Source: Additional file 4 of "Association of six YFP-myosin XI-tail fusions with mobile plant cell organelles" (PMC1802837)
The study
The authors take the tail regions of six Arabidopsis class XI myosins, replace the actin-binding motor and the neck (IQ) domain with yellow fluorescent protein (YFP), express these fusions transiently in plant cells, and examine by confocal microscopy where the signal is and how it behaves over time.

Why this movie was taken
It is the time series for one of the six, the tail of myosin XI-8 (At XI-B). Arabidopsis thaliana leaves were bombarded with YFP::myosin XI-8-tail DNA and filmed 24 h later. Single panel; yellow is the YFP channel. No separate chlorophyll colour is visible in the frames supplied; whether leaf autofluorescence adds to the yellow signal is not stated. For time series, excitation was at 488 nm without frame averaging. 50 frames; the printed clock runs from 0 to 79.87 s, so about 1.6 s per frame; playback is 16-fold accelerated. No scale bar is visible.

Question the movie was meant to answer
How is the fluorescent signal distributed in the leaf cells, and what, if anything, changes in its position over time when the fusion lacks a motor domain?

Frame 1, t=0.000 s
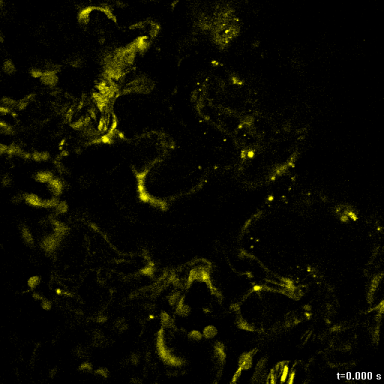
Leaf cells keep their cytoplasm in a thin layer around a large vacuole, and organelles travel through it along actin bundles. In plants, class XI myosins drive much of this traffic: the motor head walks on actin using ATP, the neck acts as a lever arm, the coiled coil pairs two heavy chains, and the globular tail is thought to attach cargo. The YFP fusion keeps only the XI-8 tail, so it may still find its target or pair with native myosin, but it cannot walk by itself. The experiment therefore asks where the tail alone goes, and whether whatever it binds still moves. If it does, native motors paired with the tail, other motors on the same organelle, or bulk cytoplasmic flow could be carrying it.

At this first time point, part of the signal is concentrated in small, separate dots, scattered or clustered along faint curved cell margins, as expected for tail bound to small organelles or gathered in aggregates. Weaker, continuous signal follows the cell edges, probably peripheral cytoplasm or wall autofluorescence. The larger rounded bodies deeper in the tissue are chloroplast-sized relative to the dots and may be autofluorescent, so I would not assign them to the tail. One frame cannot reveal movement.

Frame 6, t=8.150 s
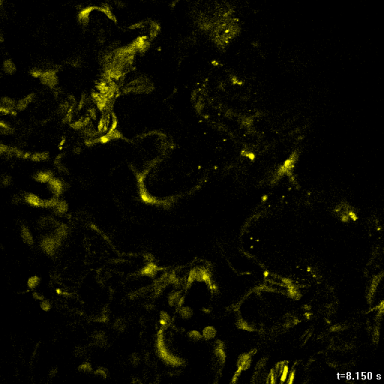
The leaf cells are still transporting cargo, but not every labelled body takes part. A bright compact body held almost still at a cell junction for about 5 s, then left along the adjoining margin. A second body ran along that margin over about 3 s, then faded, probably leaving the focal plane. A third, lower in the tissue, crept steadily along a cell edge, while another nearby only wobbled. Cell outlines stayed fixed, so this is not tissue drift.

Such pauses and individually timed starts fit organelles engaging and releasing actin tracks better than uniform streaming, though local flow could contribute. If these bodies carry the XI-8 tail, which cannot walk alone, native motors are probably pulling them.

The smallest dots, including a trio beside that margin, kept their positions. They may be tethered, aggregated or lacking an active motor; tail competition with native myosin is possible, but this movie alone cannot show it.

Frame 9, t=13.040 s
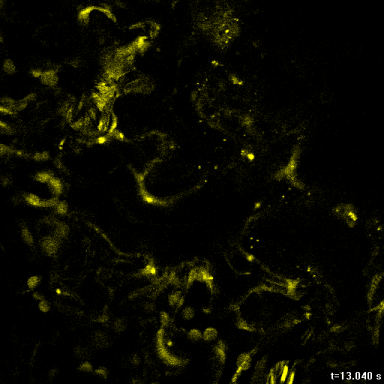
Cargo transport along this cell margin is stop-and-go, and each body keeps its own schedule. Two bright bodies approach each other from opposite ends of the margin. The upper one makes most of its move in the first 1.6 s and then almost stalls. The lower one slows over its first two steps, then covers more than twice its earlier average in the last interval and ends beside the trio of small dots, which stays put.

Opposite directions and unmatched speed changes weaken the case for one shared cytoplasmic stream. They fit organelles catching and losing actin tracks, with native motors probably pulling. However, the margin may separate two cells, each with its own flow, so streaming is not excluded.

The bright spot at the upper junction has also gone, leaving weaker three-armed signal, so it moved away or left focus. The trio's stillness next to a passing body suggests it is tethered or not engaged with motors, rather than lying in cytoplasm where nothing can move.

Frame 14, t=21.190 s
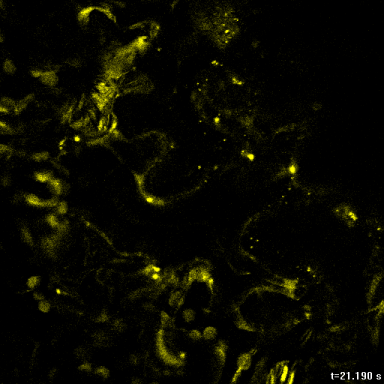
The leaf cells keep handling larger bodies in separate runs and pauses. Beneath the ridged cells, one bright body creeps away along the cell edge, takes a step about twice as long between 17.9 and 19.6 s, then slows while still short of a pair of small dots that stay put. Another appears by 17.9 s among the small dots of the cell beyond the curved margin and moves in shortening steps, probably having entered the focal plane, while the bright body in the curved margin itself barely moves. Such unmatched behaviour still favours individual engagement with actin tracks, with native motors pulling, though local flow remains possible.

Both bodies on the earlier margin are lost by 17.9 s: the lower at once, the upper after a slow step and then a long one. The trio there stays fixed, supporting tethering or aggregation. A bright body again occupies the upper junction, perhaps a recurrent stopping place where tracks meet; its identity is unknown. In the lower cluster, two bodies become distinct, which could be neighbours separating rather than division.

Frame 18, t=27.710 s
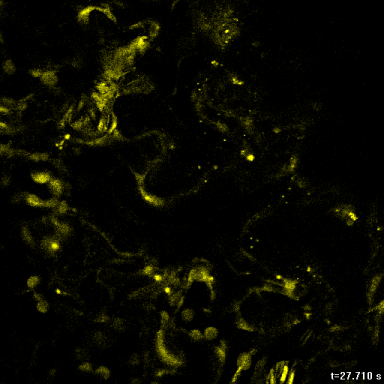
Neighbouring bodies in the same patch of cytoplasm are now moving independently. In the lower cluster, the two bright bodies come into contact by 22.8 s, then part with a gap that widens at every time point. In the last interval they move in opposite directions, one deeper into the tissue and the other slightly back. They probably met and parted rather than divided, since they were already separate before contact. Opposite motion at such close range is hard to explain by one stream and fits separate or antiparallel actin tracks, with native motors probably pulling.

A fainter body on the thin strand takes one long step toward the chloroplast-sized bodies, then creeps on. Among those larger bodies, another slips along, makes its longest step between 24.5 and 26.1 s, sharpens and then parks, so it travelled there and did not simply come into focus.

The body beneath the ridged cells speeds up at the end and reaches the pair of small dots. The pair stays put, as does the trio, but a new small dot has appeared next to the pair by 26.1 s. The upper-junction body fades over about 3 s, probably leaving the focal plane.

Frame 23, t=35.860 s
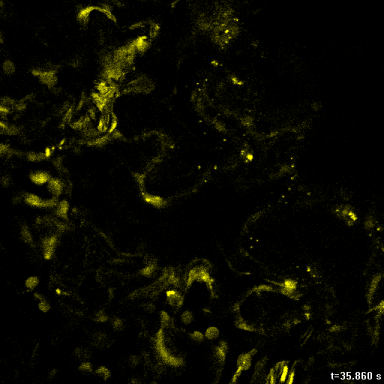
Labelled bodies are changing partners and direction rather than following one stream. In the lower cluster, the two bodies stop separating by about 29 s. The one that had drifted back reverses, runs toward its now nearly stationary neighbour, touches it by 34.2 s and is hard to resolve from it at 35.9 s. The earlier parting was therefore temporary. Known plant class XI myosins walk one way on actin, so a reversal suggests a switch to an oppositely oriented filament, or release and drift. A shared docking site could explain the repeated contact; overlap is not proof of fusion.

The body beneath the ridged cells passes through the group of small dots, moves fastest on leaving it and then slows. The original pair holds position, which strengthens the case that it is tethered or lacks active motors, but the newly arrived dot shifts the same way as the passing body. Small size alone does not mean immobile.

The body among the chloroplast-sized structures stays parked until 32.6 s, then moves away in lengthening steps as it dims, probably leaving focus. On the far side of the tissue, another body slides along a strand into the bright junction by about 31 s and stops there. The trio remains fixed.

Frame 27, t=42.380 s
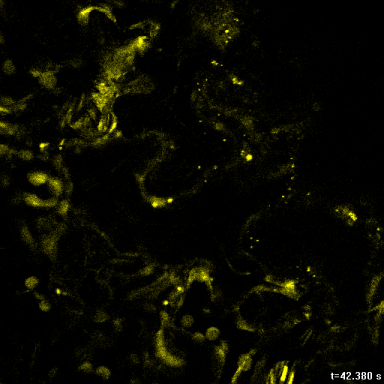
The lower-cluster contact ends without lasting fusion. Two bodies are resolvable again by 37.5 s. They stay close until 39.1 s, then roughly double their separation in the next 1.6 s and continue apart in opposite directions along the cell edge. A brief encounter followed by separate transport explains this better than fusion, probably with native motors pulling along differently oriented actin tracks.

In the curved cell margin, two bright bodies become distinct and both move the same way. The rear one advances in small, uneven steps, while the front one takes its longest step in the last interval, so the gap widens. Shared direction could mean one polarized actin bundle or local flow; the unequal speeds suggest each is engaged differently, though flow speed can also vary along a strand.

Beneath the ridged cells, the small dot that had shifted with the passing body closes on it and by 39.1 s cannot be told from it. The joined clump creeps away and changes shape, probably because it now holds both. The fixed pair of dots holds position, so tethering or lack of active motors still fits there.

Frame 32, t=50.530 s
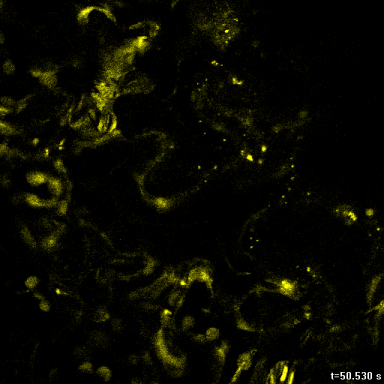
Two labelled bodies now travel in file along one path, probably on a shared actin bundle, yet with different timing. The first appears above the parked bright body and its dots at 44.0 s; two are resolved by 47.3 s. The leader advances in long steps, while the follower almost stalls and then takes the longest step by 50.5 s, partly closing the gap. Streaming along one strand could set the direction, but the stall-and-catch-up fits individual motor engagement better. The parked body nearby does not move, so proximity to a working track is not enough to recruit it.

Beneath the ridged cells, the clump resolves into two bodies by 44.0 s, which then draw apart. The smaller is probably the dot that joined earlier, since it re-emerges on the side facing the fixed pair and drifts briefly back toward it; this is a partner leaving rather than fission. The lower-cluster pair keeps separating, but slowly.

In the curved margin, the front body blurs and is lost by about 47 s while the rear one creeps on, more diffuse; defocus is likelier than disassembly. The trio remains fixed.

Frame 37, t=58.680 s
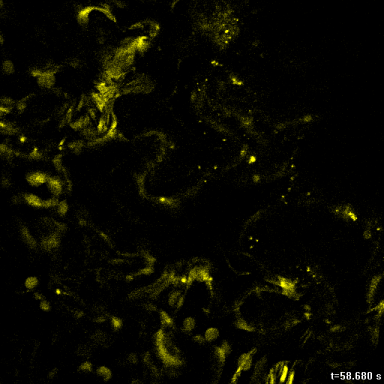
Labelled bodies now behave differently at neighbouring sites, with some running, some parking and some turning back. On the strand that fed the two bodies travelling in file, a blurred body comes in, sharpens, reaches its nearest point at 53.8 s and then retreats along the strand as it dims. With one-way myosins, that reversal suggests a switch to an oppositely oriented filament or release into local flow.

Of the two in file, only one stays resolvable by 52.2 s, probably the leader, which lay closest ahead. It creeps past the parked body without a pause, dimming, while the other overlapped the parked body or left focus. The parked body itself shifts slightly afterwards.

Beneath the ridged cells, both bodies move away from the fixed dots in the same direction and over similar distances; a shared polarized actin bundle or local streaming would both explain it.

In the curved margin, a compact body sharpens by 55.4 s and then stays put, with diffuse signal to one side, which supports defocus over disassembly. The lower-cluster bodies stop separating; one stays parked, and the other turns diffuse in the last interval.

Near the far-side dot cluster, a round body slides past in uneven steps and fades, while the dots largely stay, as does the trio.

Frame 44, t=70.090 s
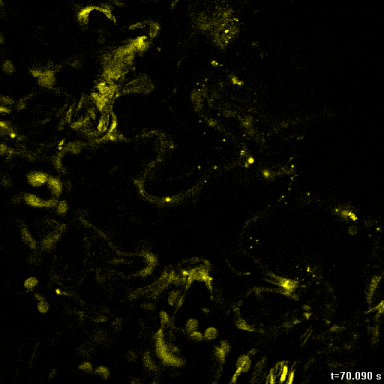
Cargo transport in these leaf cells now shows two very different tempos, a brief dash and slow creeping. Near the chloroplast-sized bodies, a diffuse body sharpens and dashes toward a parked body within 1.6 s, then slows and blurs to a weak patch by 61.9 s, probably leaving focus. The body that had crept past the parked one on the upper margin covers less distance over the whole 11 s, a roughly tenfold slower average. Its renewed brightness suggests that its earlier dimming was defocus and not loss of label. Sustained engagement with actin by native motors probably explains the dash; creeping fits intermittent engagement or slow local flow.

Beside the parked body on the upper margin, a small companion dot becomes distinct and stays in near contact, so the two may be docked together.

In the curved margin, the body I called stationary now inches along, mostly after about 65 s, so it was paused rather than permanently anchored. Beneath the ridged cells, the leading body creeps farther from the small dots. The fixed pair there and the trio still hold position, which keeps tethering, aggregation or lack of active motors as likely explanations.

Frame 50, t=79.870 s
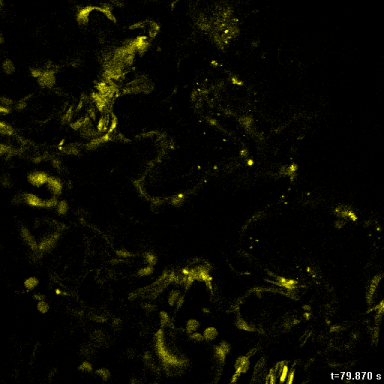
Two-way transport continues along the upper margin, and a docked small dot now leaves. The creeping body takes its longest step by about 73 s, nearly halts until 76.6 s, then resumes and reaches a line of small dots at the upper junction, where it becomes dimmer and spread out. Meanwhile the companion dot pulls free of the parked body by 71.7 s and runs toward the curved margin, the opposite way, until it fades. It had been attached to a larger body, so it is not evidence that the long-fixed dots can be released. Oppositely oriented actin tracks, with native motors pulling, fit the two directions best.

Beneath the ridged cells, a bright body flashes past the fixed pair of dots: it is sharp at 76.6 s, displaced and blurred 1.6 s later, and the pair does not move.

In the curved margin, the inching body blurs by 75 s. A second body approaches from the far side and sharpens beside it by 78.2 s, so the bright spot there is probably not the original body jumping ahead.

The trio has held for 80 s, so tethering or aggregation remains likely. Without an organelle marker or untransformed control, the movie cannot identify the cargo or motor.

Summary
Leaf cells hold their cytoplasm in a thin layer around the vacuole, and class XI myosins carry organelles along actin through it. The XI-8 tail fusion has no motor and cannot walk, so labelled cargo must be moved by native motors, by hitchhiking on another moving organelle or by flow, models still debated for plant cells (PMC13680970), or by diffusion. At 0 s, signal lay in compact bodies, smaller dots and weaker peripheral layers. By 8 s some bodies had left cell junctions or run along margins, while cell outlines stayed fixed. From 8 to 13 s two bodies approached from opposite ends of one margin. Between 22 and 42 s neighbours in the lower cluster met, parted, met again and separated. Two bodies travelled in file between 47 and 51 s with different timing, and at 53.8 s another reversed on the strand they had used. A dash near 60 s contrasted with creeping elsewhere. Most small dots, including a trio, held position to 79.87 s; the small dots that did move had joined or been docked on larger bodies. Intermittent pulling by native motors on differently oriented actin tracks is the likeliest explanation, but hitchhiking and local streaming may contribute.

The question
The movie answers this partly. Signal is punctate, in mobile compact bodies and mostly stationary dots, over weaker continuous signal at cell edges and in chloroplast-sized bodies, some of which may be autofluorescence. Position clearly changes despite the missing motor: runs, pauses, reversals and opposite directions appear at 8–13, 22–42, 47–60 and 70–80 s. Of about 100 isolated spots present at the start, roughly three quarters stayed in place for the whole film. In other work, motor-less XI-K tail reduced Golgi and peroxisome movement (PMC4033215), and a shorter tail region of several class XI myosins stopped it (PMC3807578). Here the tail does not stop all traffic, but the movie cannot say whether it slows it. Without an untransformed control, an organelle marker in the same cells or an actin or motor inhibitor, neither the cargo nor the driving force is established, nor that every moving body carries the fusion.

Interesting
1. The dots differ in mobility. Most stay fixed beside working tracks, and the trio moves no more than the field itself in 80 s. A companion film of the XI-17 tail in the same kind of leaf behaves differently: only about a fifth of its isolated dots stay put. The fixed dots here could be tethered organelles, tail aggregates, cargo with blocked motors or autofluorescent specks. I am confident of the stillness, but not its cause. Film untransformed leaves, co-express peroxisome, Golgi and mitochondrial markers, and compare tail expression levels.

2. A bright body sits at the same line of small dots, the upper junction, at 17.9–22.8 s and again at 78.2–79.87 s, but not at 35.86 or 58.68 s. This could be a preferred stopping site where tracks meet or organelles dock, or chance. I am moderately sure of the repeat occupancy, and unsure of its meaning. Film longer with labelled actin and ER, and map pauses.

3. A round chloroplast-sized body, in view from 0 s, moves rather more than its own diameter toward a rounded pair by 79.87 s, while the larger member of the pair moves only slightly. Whole-field drift is too small to explain this. Slow chloroplast repositioning or carriage by flow is possible. I am confident of the movement, but not of its identity or cause. Record chlorophyll separately in z-stacks, with and without latrunculin, in transformed and untransformed cells.

